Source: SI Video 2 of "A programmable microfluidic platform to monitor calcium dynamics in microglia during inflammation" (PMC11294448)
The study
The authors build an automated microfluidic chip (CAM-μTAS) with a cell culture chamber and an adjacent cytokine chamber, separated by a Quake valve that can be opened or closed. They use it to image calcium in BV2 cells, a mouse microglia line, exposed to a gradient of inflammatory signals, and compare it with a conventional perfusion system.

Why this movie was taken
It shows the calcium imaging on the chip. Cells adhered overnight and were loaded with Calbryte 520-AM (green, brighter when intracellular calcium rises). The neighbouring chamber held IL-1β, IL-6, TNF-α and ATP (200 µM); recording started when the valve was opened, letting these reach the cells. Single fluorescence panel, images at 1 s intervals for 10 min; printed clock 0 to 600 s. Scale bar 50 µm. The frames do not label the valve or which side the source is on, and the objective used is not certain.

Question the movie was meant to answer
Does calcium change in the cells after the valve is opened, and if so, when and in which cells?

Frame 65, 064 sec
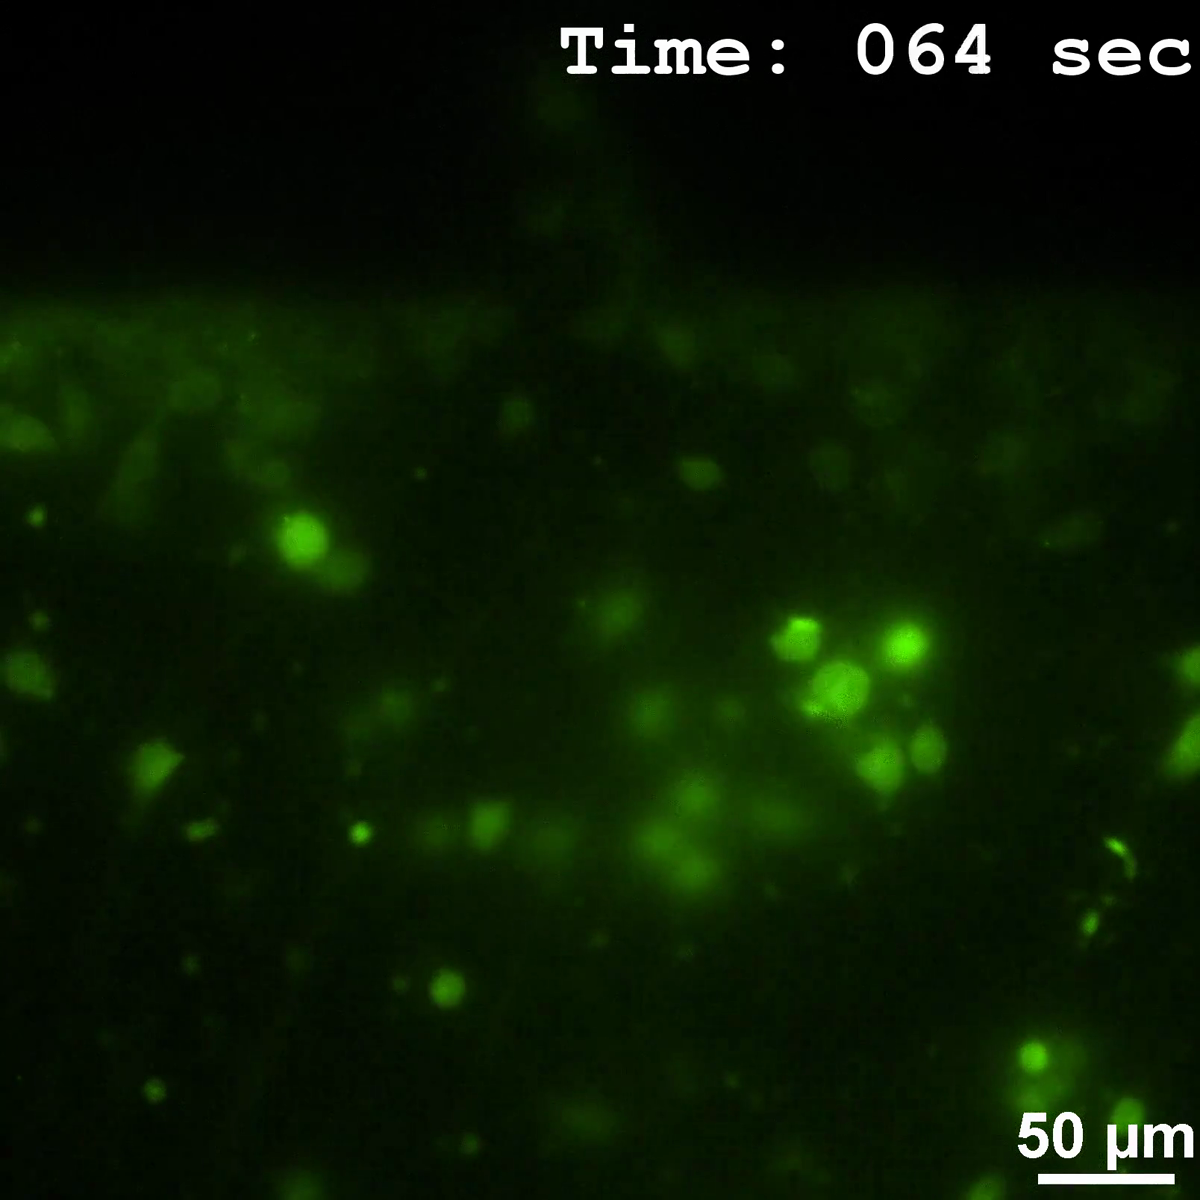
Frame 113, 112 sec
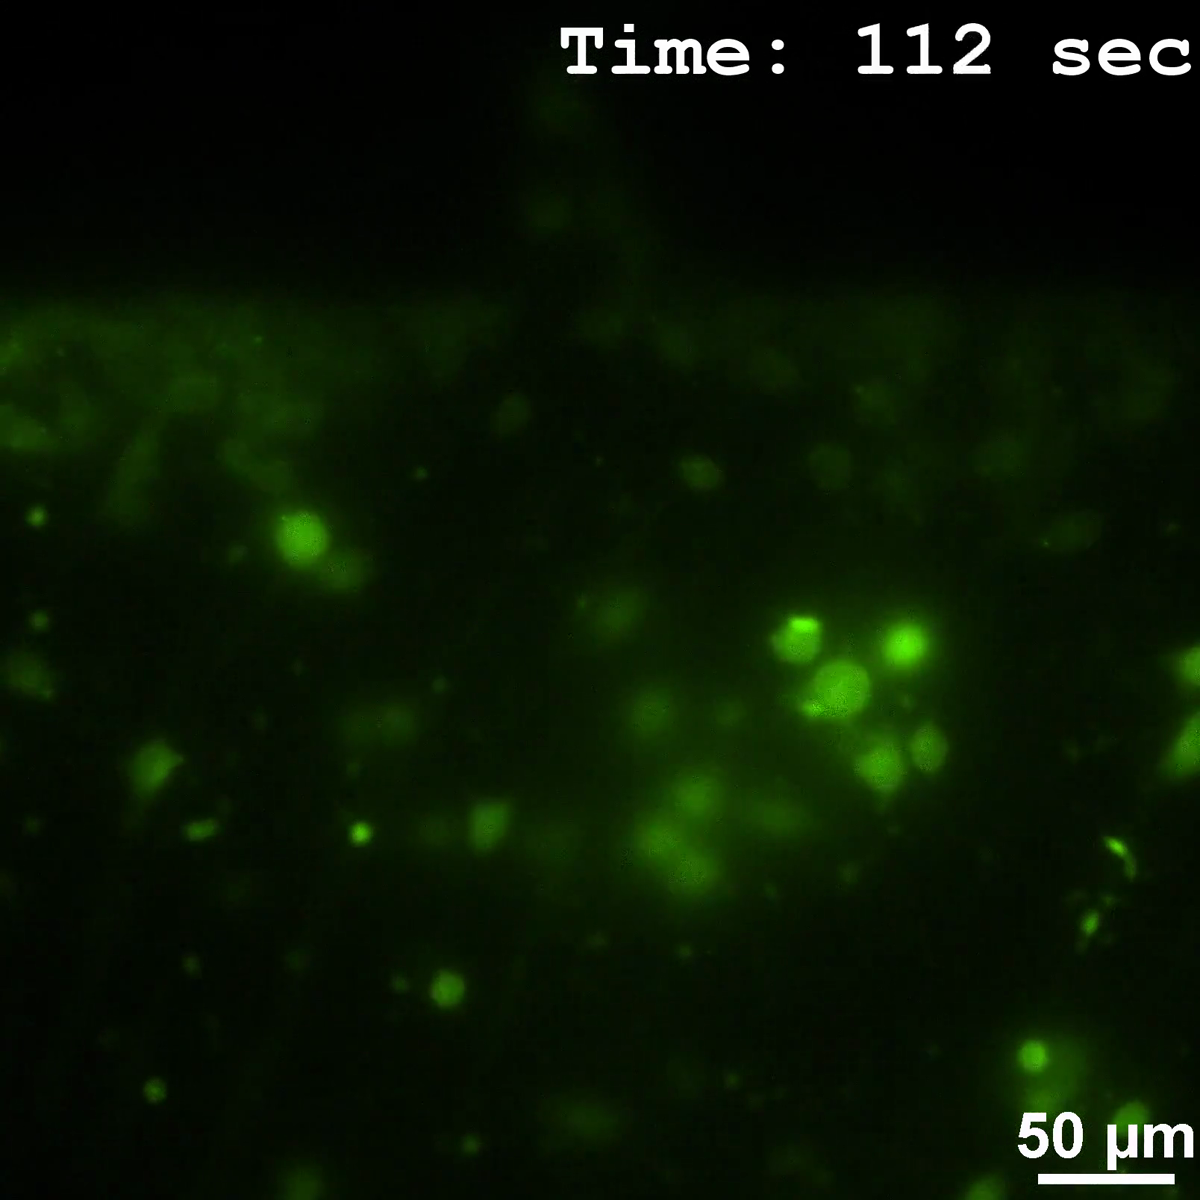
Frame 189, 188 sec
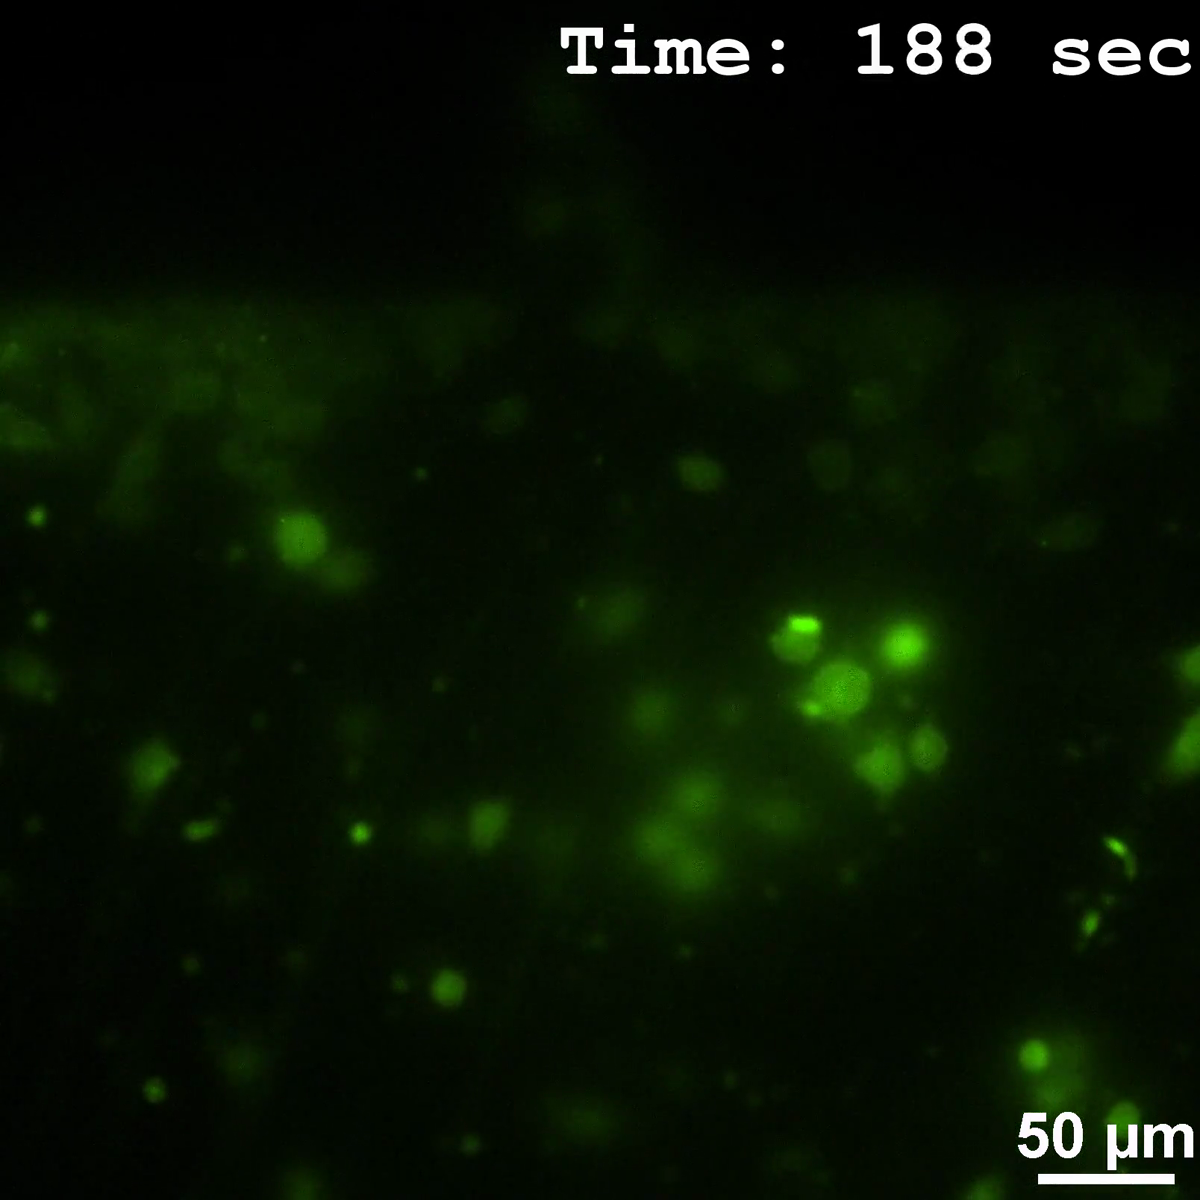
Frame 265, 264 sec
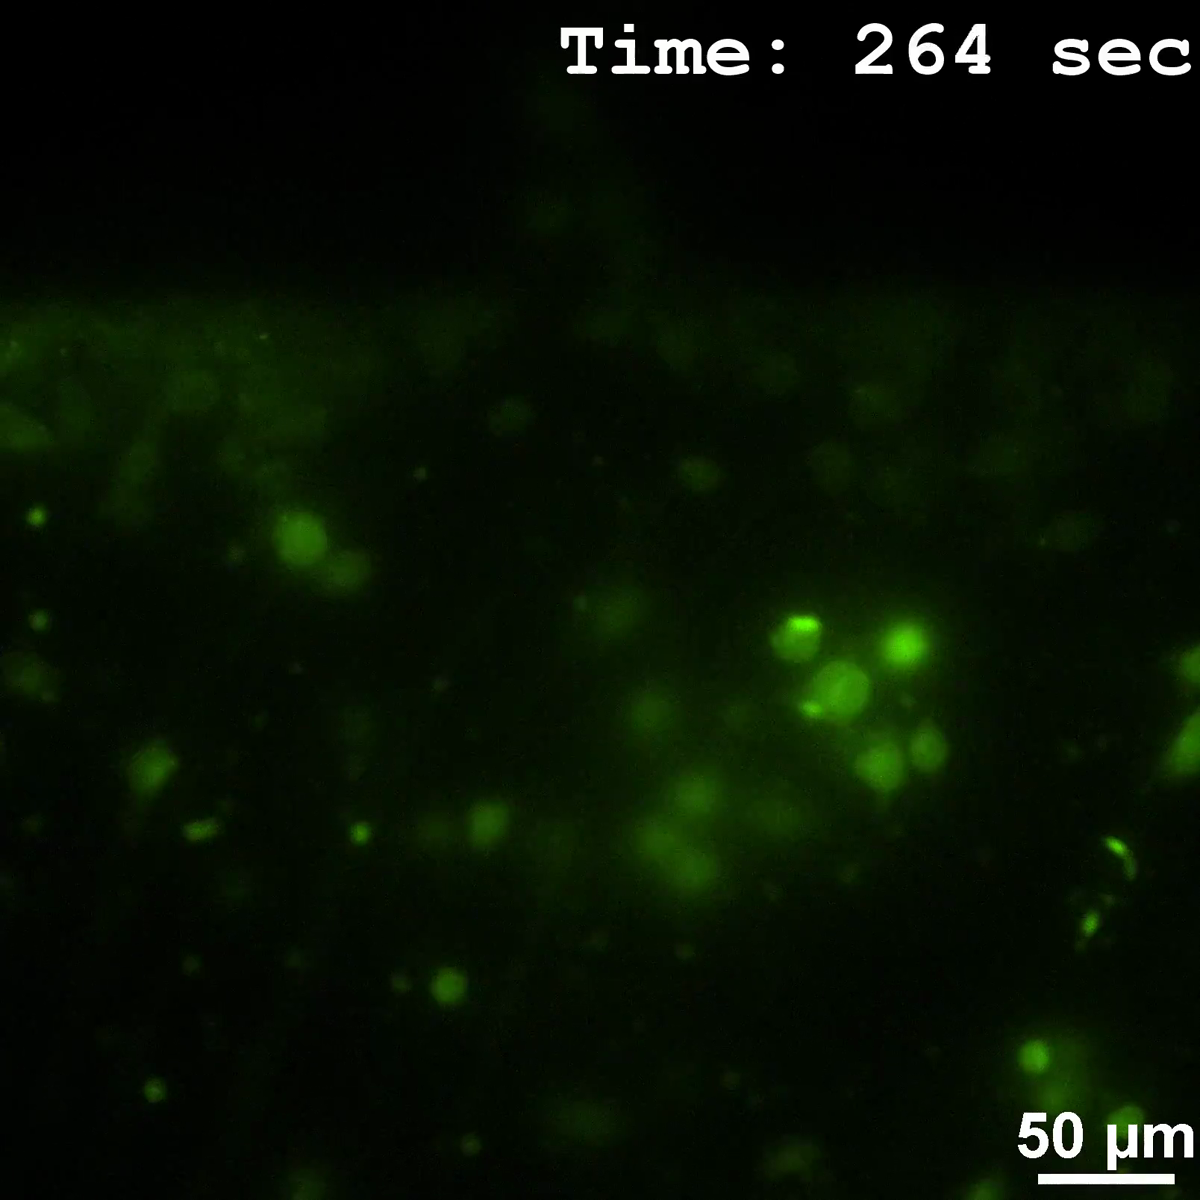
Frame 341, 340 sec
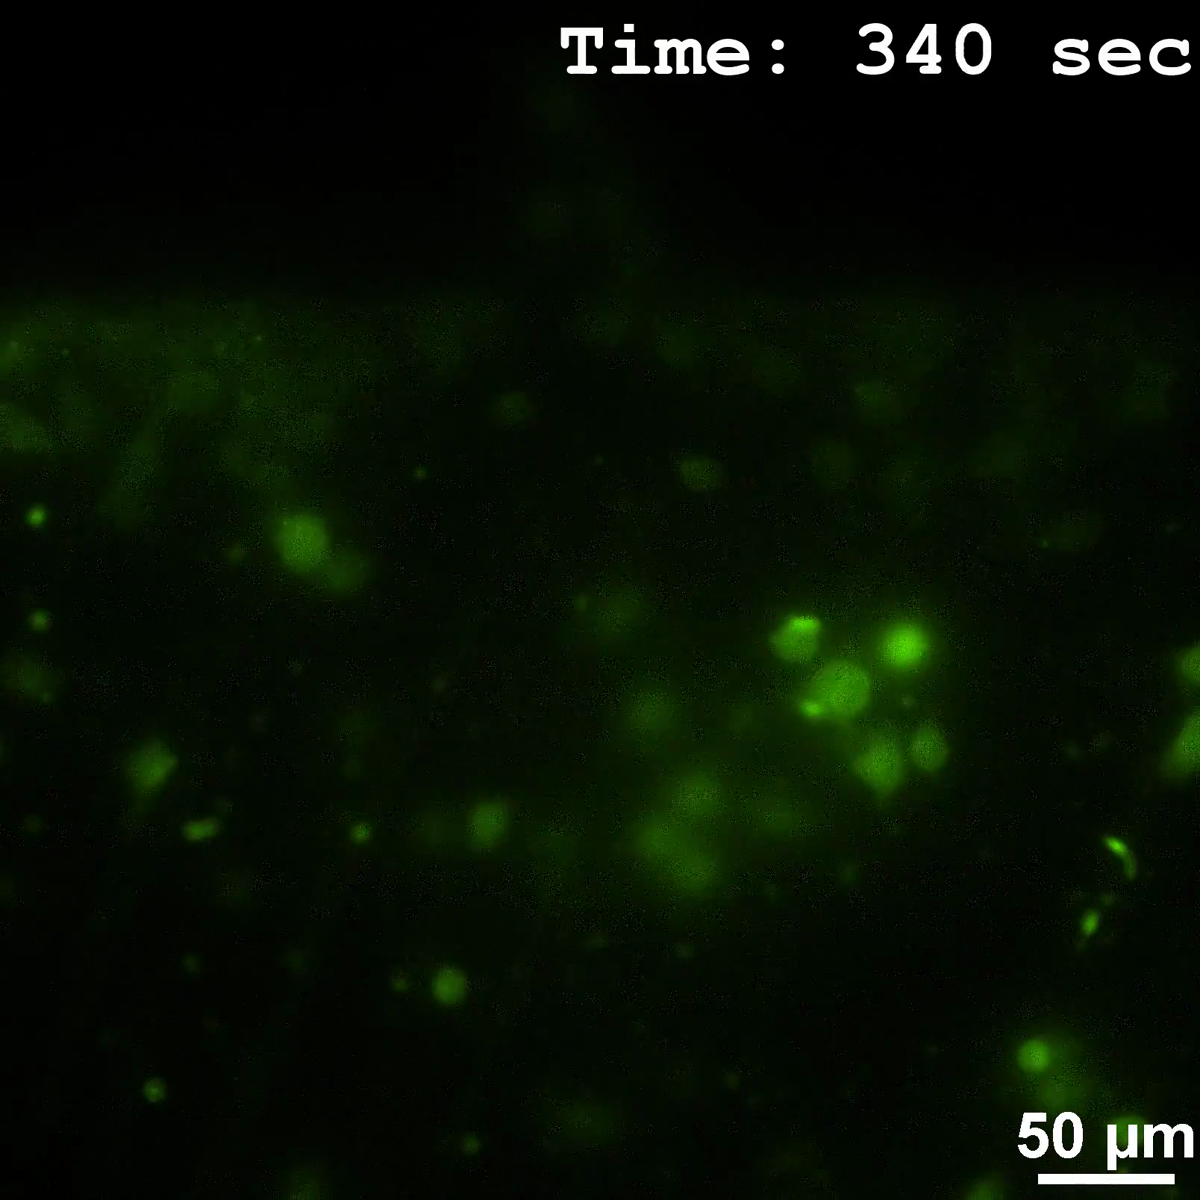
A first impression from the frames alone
Repeating cell does not simply slow down: short doublets return late, between long and irregular gaps. Seen (times from the notes): the cell first spikes every 6-10 s. Later it fires at 76, 104, 130, 138, 190, 216, 246, 296, 304, 326, 342, 348, 424, 444, 458, 488, 512 and 546 s. Close pairs 6-8 s apart (130/138, 296/304, 342/348) recur amid gaps of 20-76 s, and firing resumes at 14-34 s intervals after the longest gap (348-424 s). Inference: the cell may keep a fixed minimum cycle of about 6-8 s (IP3-receptor recovery, ER refilling or channel recovery) while the probability of starting a cycle falls. That would be excitable, threshold-like behaviour, different from an oscillator whose period stretches as ATP declines. Few neighbours with similar dim baselines do this, so it may be a distinct cell state. Caveats: printed times advance in 2 s steps, so spikes span only one or two samples, and part of the long gap falls in the heavily compressed section.

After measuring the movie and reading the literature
One microglial cell keeps firing at irregular intervals
After ATP and cytokines are released, one mouse microglia-line cell gives a quick volley of calcium flashes and then flashes 18 more times over about eight minutes at uneven gaps, and its close pairs are no more common than chance spacing would produce.

The finding rests on one BV2 cell in one movie, and the deciding tests (1-s raw data, a no-ATP control, blockers) cannot be run. Several neighbours answer the arriving ATP and cytokines with one main rise that decays over about a minute; some show a few later bumps. This cell fires sharp whole-cell flashes instead. All 18 listed late spikes are there, after five opening ones. The average image at spike times shows only this cell and the clock. No other spot gave more than six events at the threshold where it gave 23. The observation is real.

Its meaning is more ordinary than proposed. The first five intervals average 10 s and the last 17 average 27.6 s (p 0.006). From 76 s onward there is no trend (p 0.91) and no detectable serial correlation. The reader is right that the period does not simply stretch, but a steadily falling firing probability is not seen either; counts per quarter are 5, 5, 5 and 3, so only a late decline is possible. The 'doublets' are 3 of 17 intervals, no more than random triggering with a short dead time gives, and the 76-s gap is equally expected. Two second pulses are smaller and broader, so they may be after-pulses.

Some measurements cut against a simple random reading. Firing is more regular than a memoryless process (p 0.035). If the pairs are merged, a rhythm near 27 s with skipped beats reaches p 0.009-0.044; unmerged it is 0.034-0.19, and an earlier shuffle test gave 0.36. Merging was decided after seeing the data, so I leave this open. Decoding at 2 s matters: several spikes fill one sample, thinning loses 4 of 18, and one or two hidden spikes would lower the variability to 0.51 or 0.46. Compression also flattens 380-408 s, inside the longest gap.

The paper reports several multi-peak cells and suspects heterogeneity. Fig. 6 shows this cell but does not circle it, and its traces stop at 180 s. SI Fig. 4 could not be opened. Fig. 5 shows the dextran marker still rising at 10 min, which speaks against falling ATP as the cause. The only other movie is a dye demonstration.

ATP-evoked oscillations in rare BV2 cells are published, and interval lengthening at onset followed by stationary spiking is known in HEK cells as cumulative refractoriness. Store depletion, P2X entry or IP3 receptors remain inferences here. What is left as new is this one cell's interval record: a new case of a known kind.

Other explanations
1. A noisy pacemaker near 27 s with skipped beats and small after-pulses. For: many gaps are 24-34 s or near two or three times that; merged phase-locking p 0.009-0.044; unmerged p 0.034-0.19; a clock with 6-s jitter and a quarter of beats lost gives the same strength (median R 0.53 against 0.52 seen). Against: shuffled intervals p 0.36 in an earlier version (R 0.45, with a doubtful event at 286 s); merging was chosen after seeing the data. About 0.3.
2. A smoothly stretching oscillator as ATP falls. Against: zero trend from 76 to 546 s; the dextran profile in Fig. 5 keeps rising to 10 min, although dextran is not ATP and ATP can be degraded. About 0.05. It fits only the opening six intervals, as adaptation does.
3. Doublets are one event with an after-pulse. For: second pulses at 138 and 304 s are smaller and broader. Against: 3 pairs only, aliased amplitudes. About 0.4; compatible with the main reading and with rival 1.
4. Compression, lamp or spliced-frame artefact. Against: cell-shaped, cell-only signal. Below 0.02 for the 23 spikes; the 380-520 s gaps and amplitudes are affected.
5. Flow or valve pulses. Against: no consistent spike-locked signal in 9 other regions. About 0.03.
6. A distinct cell state. Only this spot passes 6 events at the stricter threshold (23 against at most 6), but loading, density and position also differ. Untested.

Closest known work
Nearest: PMC10754692 (opened): 'cumulative refractoriness' - after stimulus onset intervals lengthen and amplitude falls to a stationary state, often with weak interval correlations; HEK cells and a store-depletion model. Same time structure; different cell and stimulus.
PMC5083710 (opened): BV2 cells, ATP ≤100 µM also induces oscillations, rare in single cells, assigned to P2X4. Same cell line, ATP and rarity; no interval analysis in the passages read.
PMC5553643 (opened): 0.1 µM ATP gives sustained regular oscillation in BV-2 in calcium-free medium. It cites Wu et al. 2013, 'Cell-cell communication induces random spikes of spontaneous calcium oscillations in multi-BV-2 microglial cells' (title only).
PMC2917103 (opened): oscillations as random spikes with a refractory time; astrocytes and simulation.
PMC9868579 (opened): model; microglia show oscillatory and aperiodic transients.
Left as new: the interval sequence of one BV2 cell, onset lengthening then uneven firing, under a rising ATP and cytokine gradient.

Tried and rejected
Rejected: field-wide or spliced-frame artefact and synchrony with 9 other regions; smooth lengthening after 76 s; excess of doublets over a refractory-random process; pure memoryless firing (CV p 0.035). Left open: a 27-s rhythm. Failed: SI Fig. 4 image; SI Video 1 as control.

